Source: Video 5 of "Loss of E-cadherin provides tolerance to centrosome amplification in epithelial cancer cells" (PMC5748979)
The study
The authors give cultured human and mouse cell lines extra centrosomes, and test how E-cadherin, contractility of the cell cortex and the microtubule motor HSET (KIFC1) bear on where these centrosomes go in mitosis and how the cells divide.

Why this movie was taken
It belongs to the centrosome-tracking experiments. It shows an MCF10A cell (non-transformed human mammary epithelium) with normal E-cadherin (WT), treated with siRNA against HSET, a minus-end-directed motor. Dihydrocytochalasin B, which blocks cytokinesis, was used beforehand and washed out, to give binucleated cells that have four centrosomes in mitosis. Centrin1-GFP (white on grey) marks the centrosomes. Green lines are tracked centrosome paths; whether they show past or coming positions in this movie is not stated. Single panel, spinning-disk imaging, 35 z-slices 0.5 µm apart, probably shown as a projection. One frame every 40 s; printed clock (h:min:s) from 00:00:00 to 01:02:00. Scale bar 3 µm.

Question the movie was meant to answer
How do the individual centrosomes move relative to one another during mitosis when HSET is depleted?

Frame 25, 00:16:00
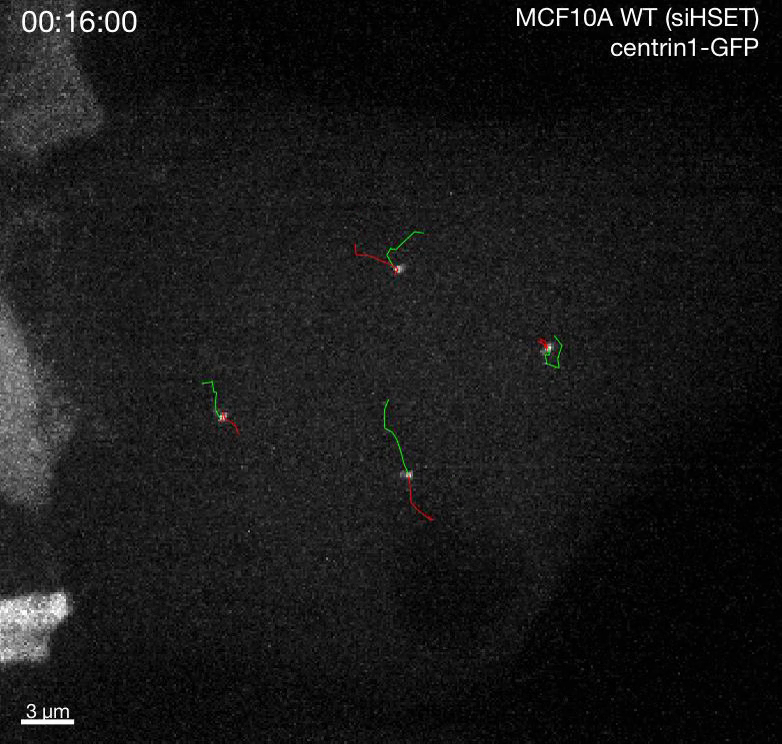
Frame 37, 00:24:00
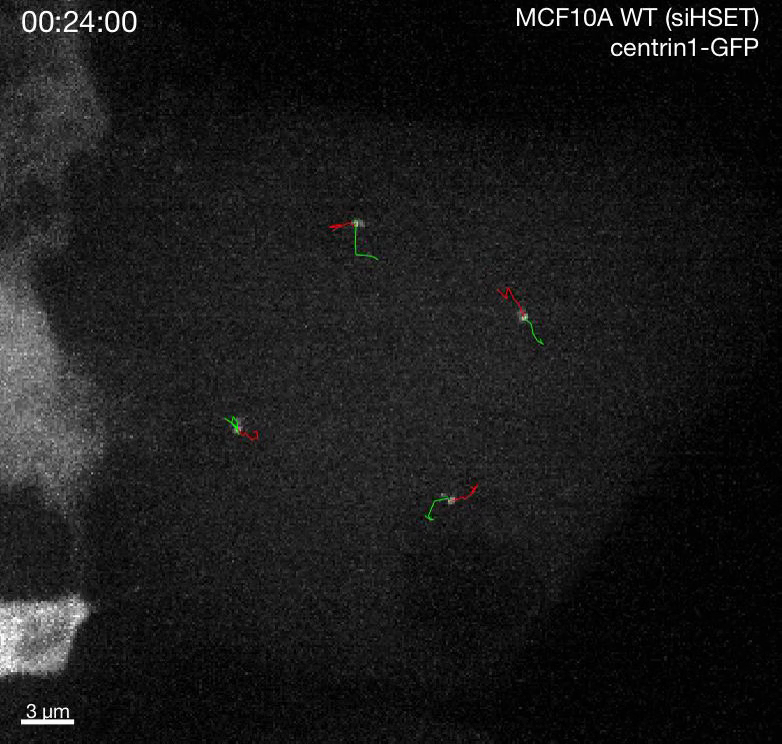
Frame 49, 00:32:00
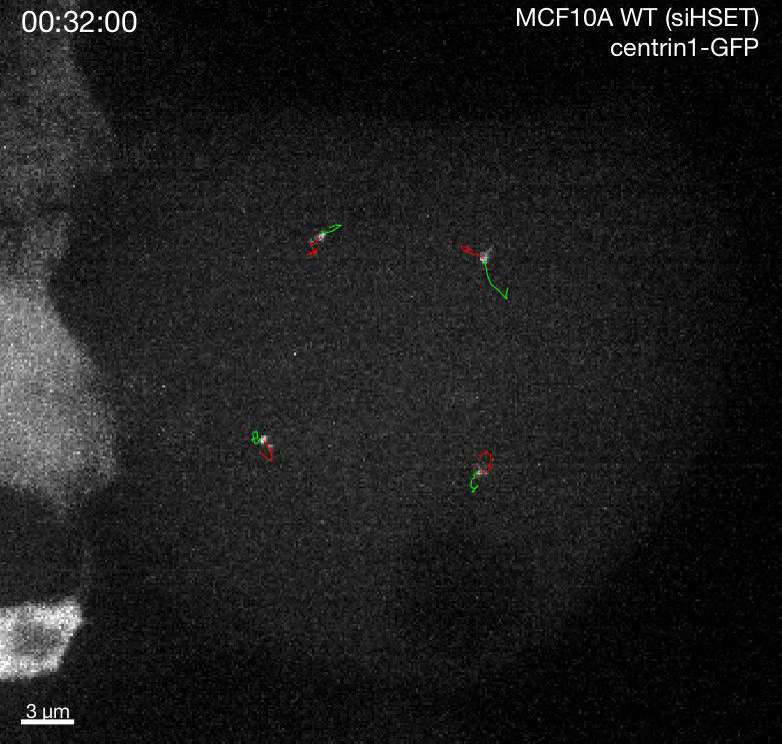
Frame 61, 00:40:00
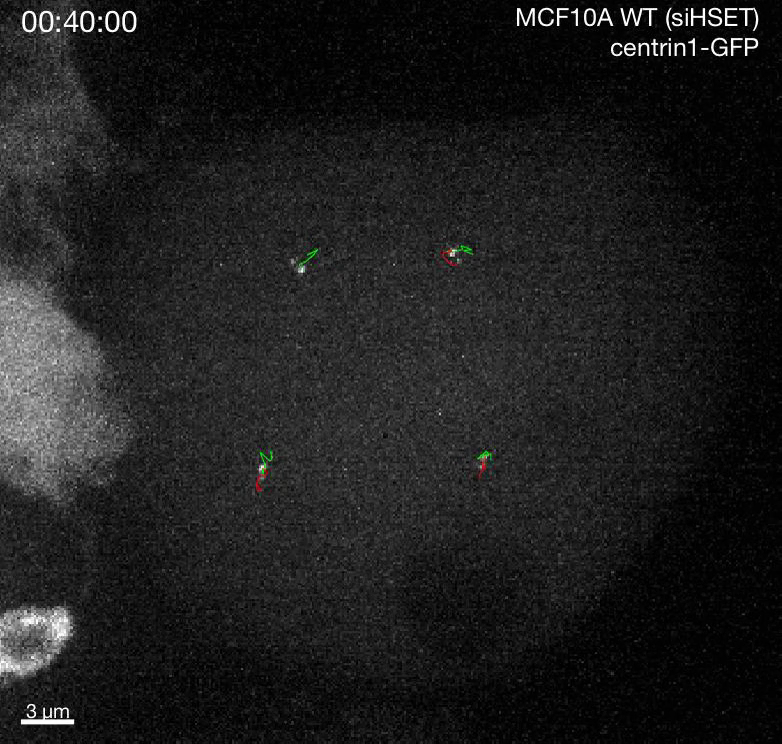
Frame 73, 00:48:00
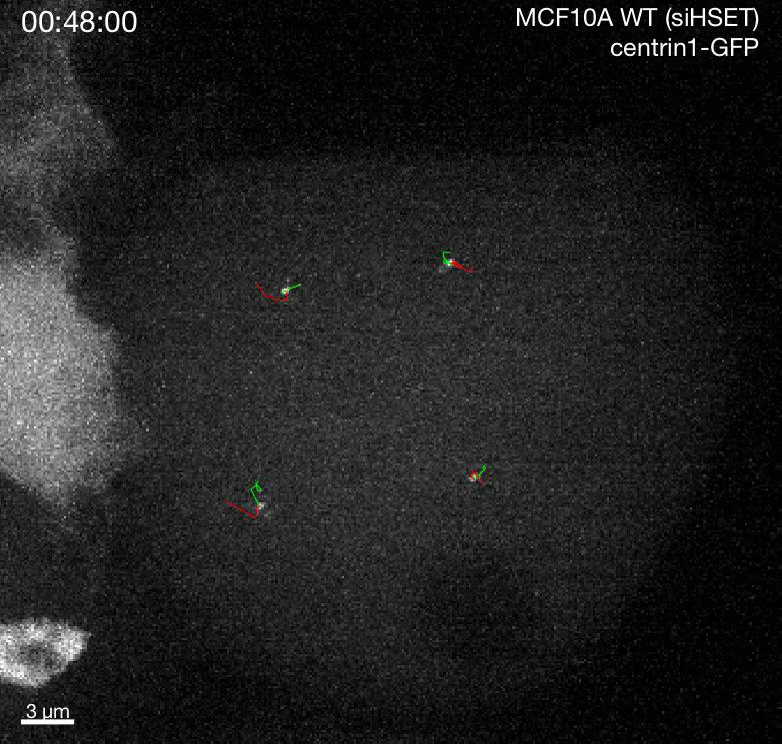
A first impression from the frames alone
The turning array stops with the neighbour contact bisecting a pole pair, and a furrow later forms there. Seen: at about 16:00 the left pole faces the neighbour's bulge almost directly. The array then turns in one sense by roughly 35-40 degrees. By 40:00-48:00 the upper and left poles sit on either side of the bulge, whose tip lies close to the midpoint between them. The turn has nearly stopped there, and at 01:02:00 the neighbour's wedge enters the cell at that place. The neighbour also advances along this margin while the array turns. Known: in other epithelia, E-cadherin contacts can bias spindle orientation through LGN/NuMA-dynein. Inference: with four poles that cannot cluster, the stable orientation may place a contact between two poles rather than opposite one, so the contact would help choose the furrow site. Chance alignment, whole-cell drift after 40:00 or intrinsic chiral torque remain possible.

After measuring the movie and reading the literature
Four-pole spindle turns, ending astride a neighbour's bulge
In one cell with four spindle poles the array turned about 40 degrees and ended with a neighbour's bulge midway between two poles, but the two comparable cells ended with a pole pointing at their neighbour, so nothing shows that the neighbour set the resting position or the cleavage site.

The tests that matter came out against the claim or cannot be run. If a contact made a four-pole array rest astride it, other such cells should do so: 0 of 2 do. Isolated cells, labelled E-cadherin and many-cell angles are not available here.

The geometry in Video 5 is real, in one cell. An MCF10A cell with E-cadherin, depleted of HSET, carries four centrosomes that never cluster. The array turns counter-clockwise 41 degrees between frames 25 and 73, already under way from about frame 13 and nearly finished by frame 61. At frame 25 the left pole lies 7-8 degrees from the contact direction. By frames 73-77 the contact is within about 2 degrees of the bisector of the upper and left poles, at three thresholds. The contact direction itself moves only a few degrees.

The causal reading fails on three points. First, the turn slows before bisection: at frame 61 the contact is 7-11 degrees off, and the rest closes slowly. Second, the comparison cells end differently. In Video 2, with E-cadherin and no siRNA, the array turns clockwise, and the nearest pole's offset from the contact falls from 28-43 degrees at frames 27-35 to 2-7 degrees at frames 51-63. It moves from near-bisecting to pole-on, the reverse of Video 5. In Video 6, without E-cadherin and with HSET depleted, a pole lies 4-7 degrees from the neighbour near anaphase. Neither is an exact match for Video 5. Third, the contact is not a favoured furrow site. From frame 81 to 94 the boundary moves in by about 5 um at the top, bottom and right, and least at the neighbour, from 14.7 (16.8 at frame 85) to 13.9 um; the bottom is confounded by a vacuole. Furrows between all adjacent asters are known from multinucleate Dictyostelium.

E-cadherin/LGN guidance, in the nearest paper opened, points a pole at the contact, a state this cell leaves. Cell shape may contribute, but my shape measure depended on threshold. Centrin1-GFP brightness does not show E-cadherin, and dark areas may contain low-expressing cells.

By inference, chance would give this closeness in about 4-22% of cases, for a feature chosen after the fact. The paper plots centrosome distances and smallest pole angles, not array rotation or contact angle. Seen: a turn, a close bisection, four furrows. Untested: cause and mechanism. Verdict: observation confirmed; contact-guided stopping and furrow choice not supported.

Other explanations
(a) E-cadherin contact sets a two-poles-astride resting state and helps choose the furrow, about 0.04. For: final offset about 2 deg in 1 of 1 WT siHSET cells. Against: 0 of 2 comparison cells; E-cadherin-positive Video 2 turns the other way, from near-bisecting to pole-on; known E-cadherin/LGN guidance points a pole at the contact; furrow shallowest there. E-cadherin is not imaged, and dark areas may hold low-expressing neighbours.
(b) Cell shape or retained adhesion corners steer the poles, about 0.13. For: at one threshold a four-fold shape component had phase about 50-56 deg from frame 25 while pole phase moved from 7 to 51 deg. Against: threshold-dependent, amplitude 0.1-0.4 um by frame 73 at thresholds 0.6-0.7, and contaminated by dim cells on the left.
(c) A consistent chiral torque, about 0.03. Against: Videos 5 and 6 turn counter-clockwise, Video 2 clockwise.
(d) Stage drift or whole-cell rotation, under 0.05 for the turn. Against: the vacuole stays at the lower margin while the array turns about 40 deg (by eye, the automatic readout in a check failed).

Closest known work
Nearest: PMC5216124 (Gloerich 2017; opened in passages): E-cadherin recruits LGN/NuMA and biases bipolar MDCK and S2 spindles perpendicular to the contact. Same: contact as orientation cue in E-cadherin cells. Differs: bipolar, quantified, predicts a pole toward the contact; Videos 2 and 6 look like that, Video 5 does not.
PMC7349700 (multinucleate Dictyostelium; opened in passages): furrows ingress between asters even without a linking spindle. Same: furrows between neighbouring poles. Differs: organism, no neighbour role.
PMC12193269 (opened in passages): orientation predicted by the long prometaphase axis. Same: shape/adhesion rival. Differs: no multipolar case in the passages read.
PMC6381790 (abstract only): cell shape from tricellular junctions predicts division axis and needs functional cadherin. Differs: tissue, bipolar.
What is left as new: only a single-cell angle measurement of a four-pole array against a bright neighbour; the searches found no paper measuring this.

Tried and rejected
First automatic track lost the lower pole early and the right poles late; replaced by keyframed tracking. Simple neighbour tip finder caught centrosomes; replaced with region masks and centrosome masking. Four-fold shape steering: not robust. Vacuole readout: unusable. First Video 2 contact readout invalid because it captured the pole; redone with centrosomes masked, using pole positions interpolated from hand keyframes. In a check the contact direction at frames 19-31 jumps (132-174 deg) because the neighbour has an upper lobe and a left margin, and at frame 58 the tip moves to the upper lobe at one threshold with little change in angle (168-174); the late pole-on values agree across thresholds. Video 6 readout at frames 88-90 jumps with the mask and was not used; one outgoing pole's track is lost late.

